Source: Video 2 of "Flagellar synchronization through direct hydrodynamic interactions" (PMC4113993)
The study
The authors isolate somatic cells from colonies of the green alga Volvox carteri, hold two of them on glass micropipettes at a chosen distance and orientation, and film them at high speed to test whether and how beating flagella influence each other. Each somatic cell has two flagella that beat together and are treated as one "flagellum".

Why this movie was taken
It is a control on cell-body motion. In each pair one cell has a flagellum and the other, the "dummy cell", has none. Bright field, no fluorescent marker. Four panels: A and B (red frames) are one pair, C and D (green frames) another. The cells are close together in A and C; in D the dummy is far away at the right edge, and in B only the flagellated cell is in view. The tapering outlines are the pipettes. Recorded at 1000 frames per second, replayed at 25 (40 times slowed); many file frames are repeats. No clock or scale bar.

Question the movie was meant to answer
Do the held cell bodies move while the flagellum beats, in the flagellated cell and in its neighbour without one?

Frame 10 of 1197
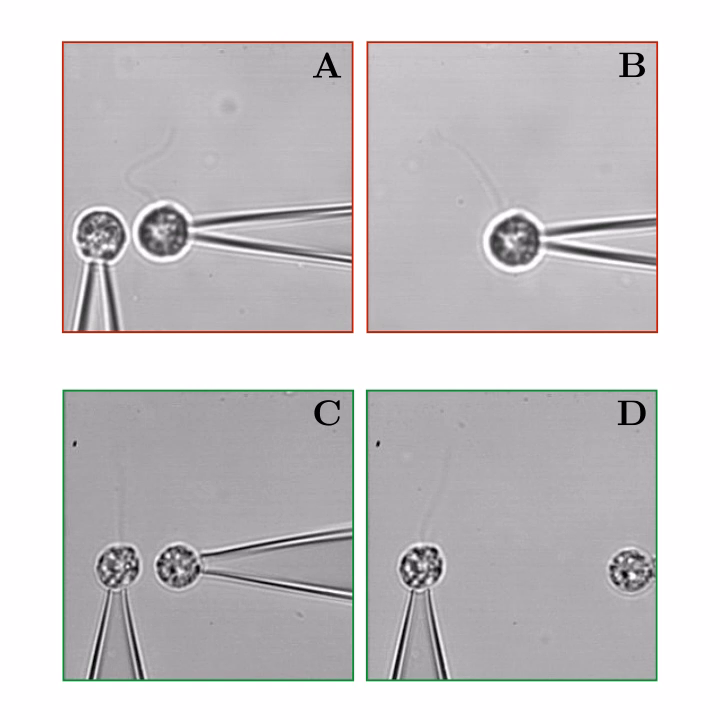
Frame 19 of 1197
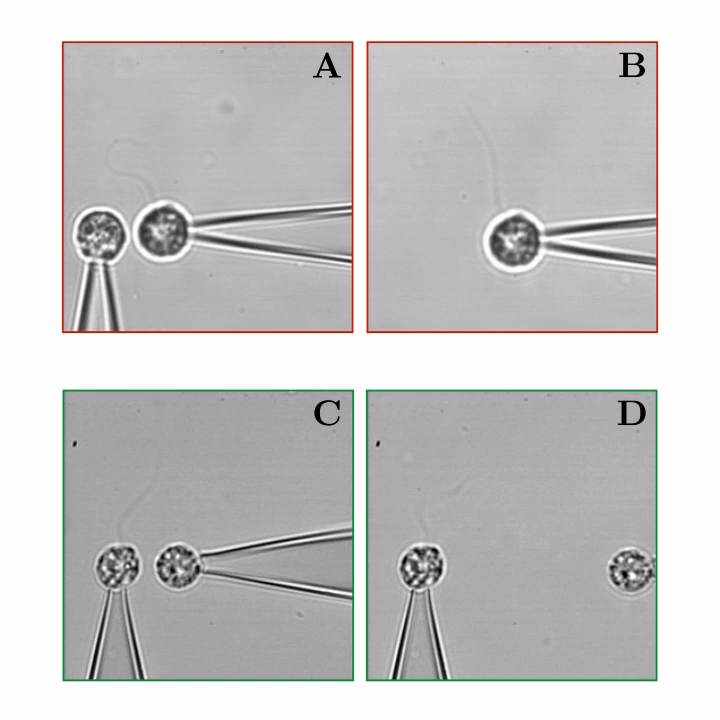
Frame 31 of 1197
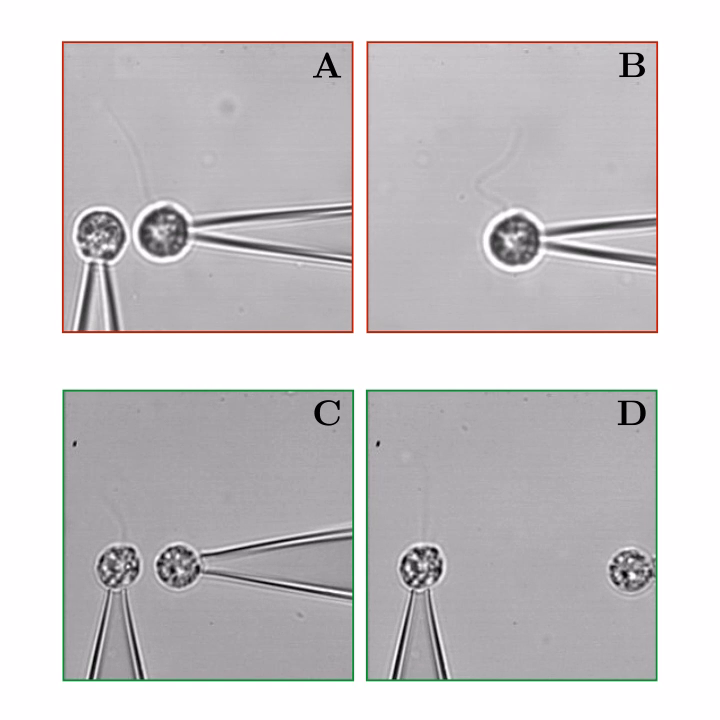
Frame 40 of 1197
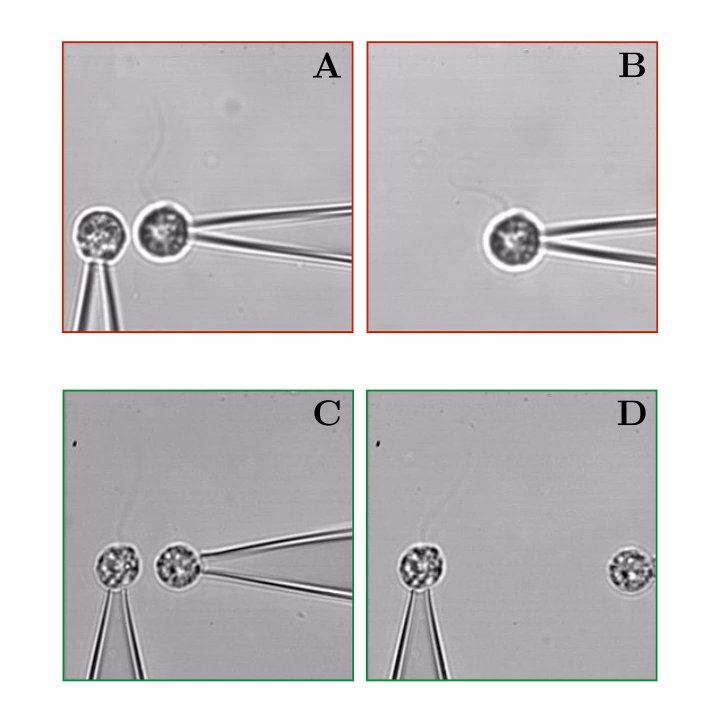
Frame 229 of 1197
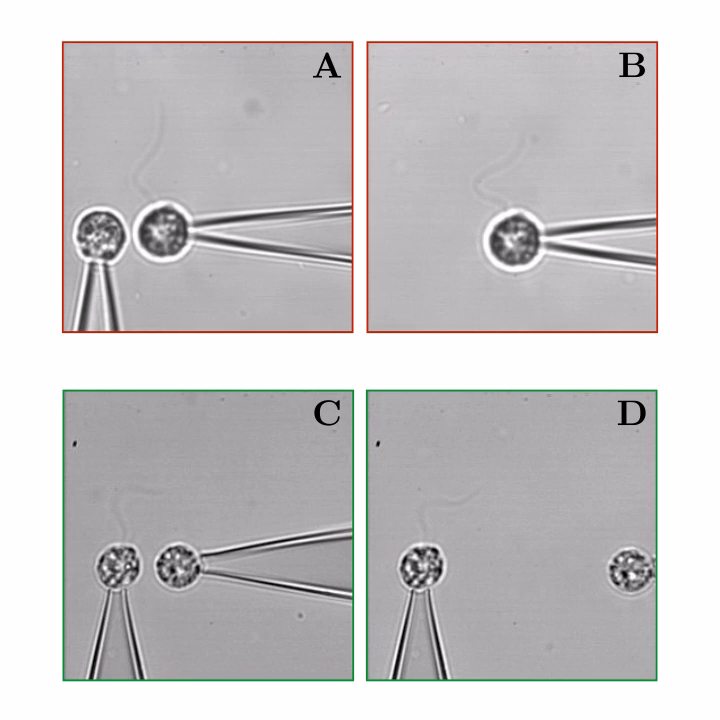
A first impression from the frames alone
Pipette-held cell bodies rock once per beat, by about the same amount with or without a close neighbour. The control asks whether held bodies stay still, and they do not quite. The notes put the swing at about 2% of a diameter with a turn of about 1.5–2°. The kymograph through B shows outline and internal bands undulating together, in step with the flagellar streaks, with no dummy in view. Recoil from the cell's own flagellum on a slightly yielding hold is the likely cause (inference). The displacement is therefore a possible per-beat force readout. It is also a small mechanical feedback onto the flagellar base, which a clamped-cell model leaves out.

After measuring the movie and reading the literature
Held algal cells recoil with each beat
In all four panels of this movie (two cells, two recordings each), an algal cell held on a glass pipette tilts by about 1.4 to 2 degrees with every beat of its own flagellum, which the authors' caption already says in words, while a nearby cell without a flagellum tilts about 30 to 60 times less.

Two tests the mechanism needs could not be run: no beat stops, and hold stiffness is never varied. A third, comparison with calculated torque, came out only in part.

The movie asks whether pipette-held Volvox cells stay still while a flagellum beats. The flagellated cell tilts once per beat in 4 of 4 panels (2 cells, 2 recordings each): 1.70° and 1.98° in A and B, 1.45° and 1.40° in C and D, with shifts of 0.7–1.0 px. The frequencies match the flagellar regions, analysed separately. In Video 1 the same holds in 8 of 8 recordings of two beating cells, with 7 of 7 testable pipettes still.

The first reader's refuting conditions fail. Masking the half nearest the flagellar base changes nothing, and pipettes are null in 4 of 4 panels. The cell pivots near the pipette mouth, up and down if held from the side, left and right if held from below. Panel B, with no neighbour in view, rocks as much as A. 'By about the same amount' means within 15%: A is 14% below B, more than beat scatter explains, and C is 4% above D. In Video 1 the two cells' spacing trends disagree.

In C the body turns against the extended flagellar sweep, as recoil predicts. A resistive-force torque has the right sign but correlates only 0.47–0.80 without lag. Tracing 40 rather than 70 px changes the lag from about 70–77° to 36–41° and the stiffness threefold, up to about 5 × 10^4 pN·µm. So recoil is the likely cause, but the force readout and the feedback on the flagellar base remain untested.

The dummy cells are nearly still. C shows 0.025° at its neighbour's beat in both halves of the movie; A (0.014°) and far D (0.010°) each miss the rotation null in one half. These are hundredths of a pixel in a compressed movie.

The source paper already reports the main point: its legend says the flagellated cell shows 'some counterrotation' and the dummy 'no visible rocking', and its text bounds dummy rocking at 0.5° and stiffness at above 3 × 10^4 pN·µm. None of the nine figures viewed plots body motion. Calibrated force reading from a pipette-held alga is in print for Chlamydomonas, by pipette bending.

The observation stands and is the authors' own. What remains is a size, a pivot and an order-of-magnitude stiffness, all consistent with their conclusion.

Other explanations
1. Stage, camera or whole-pipette vibration: about 1%. Pipettes null in 4 of 4 panels and 7 of 7 in Video 1; the two pairs differ in frequency.
2. Compression or flagellar pixels leaking into the fit: about 2%. Half-body masks agree; pivot direction differs correctly between side-held and bottom-held cells.
3. A neighbour's flow as main cause: under 1%. B has no neighbour in view and D's is far, yet swings are as large.
4. Bending of the aspirated neck or body rather than turning in the hold: about 5%, not separable here. It would still be recoil in a broad sense.
5. Viscous give in the hold causing a true lag: about 15%, not excluded; the lag shrinks as tracing lengthens.
6. For the dummies, faint rocking by neighbour flow: about 65% in C, 50% in A, 35% in D. For: frequency, pivot sense, null pipettes (A and C) and cross-pair nulls (C and D dummies). Against: hundredths of a pixel, and A and D fail the rotation null in one half.

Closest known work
PMC4113993 (source, opened): the same counterrotation in the same movie, in words. Left as new: its size, pivot and a rough stiffness.
PMC7014799 (opened, passages): Chlamydomonas partly aspirated on a force-sensing pipette; beat-frequency deflection gives 26 ± 5 pN. Same idea of a held alga as force readout, but calibrated; there the pipette bends, here it is still and the cell tilts at its mouth.
PMC3973360 (opened, passages): held Chlamydomonas; names body rocking as a possible coupling and describes slight rocking during slips; no per-beat size in the passages read.
PMC11098555 (opened, passages): captured cells in imposed flow, described as stationary in the lab frame.
PMC7616081 (opened, passages): cells described as caught and fixed.
PMC4114168 (opened, passages): commentary on the source; held-body rocking not mentioned in the passages read.
Geyer et al. 2013, PMC3831506: not available; known only through citations.

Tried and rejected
Vibration, flagellar-pixel leakage and repeated frames as causes. Ink marks as references: too small and noisy. A common effect of spacing: sign differs between cells. A true lag of rocking behind torque: 36–77° depending on traced length. Stiffness as a measured value: threefold dependence on traced length; A and B poorly traced, 31–78 px. Dummy rocking in A and D as firm: one half of the movie fails the rotation null.

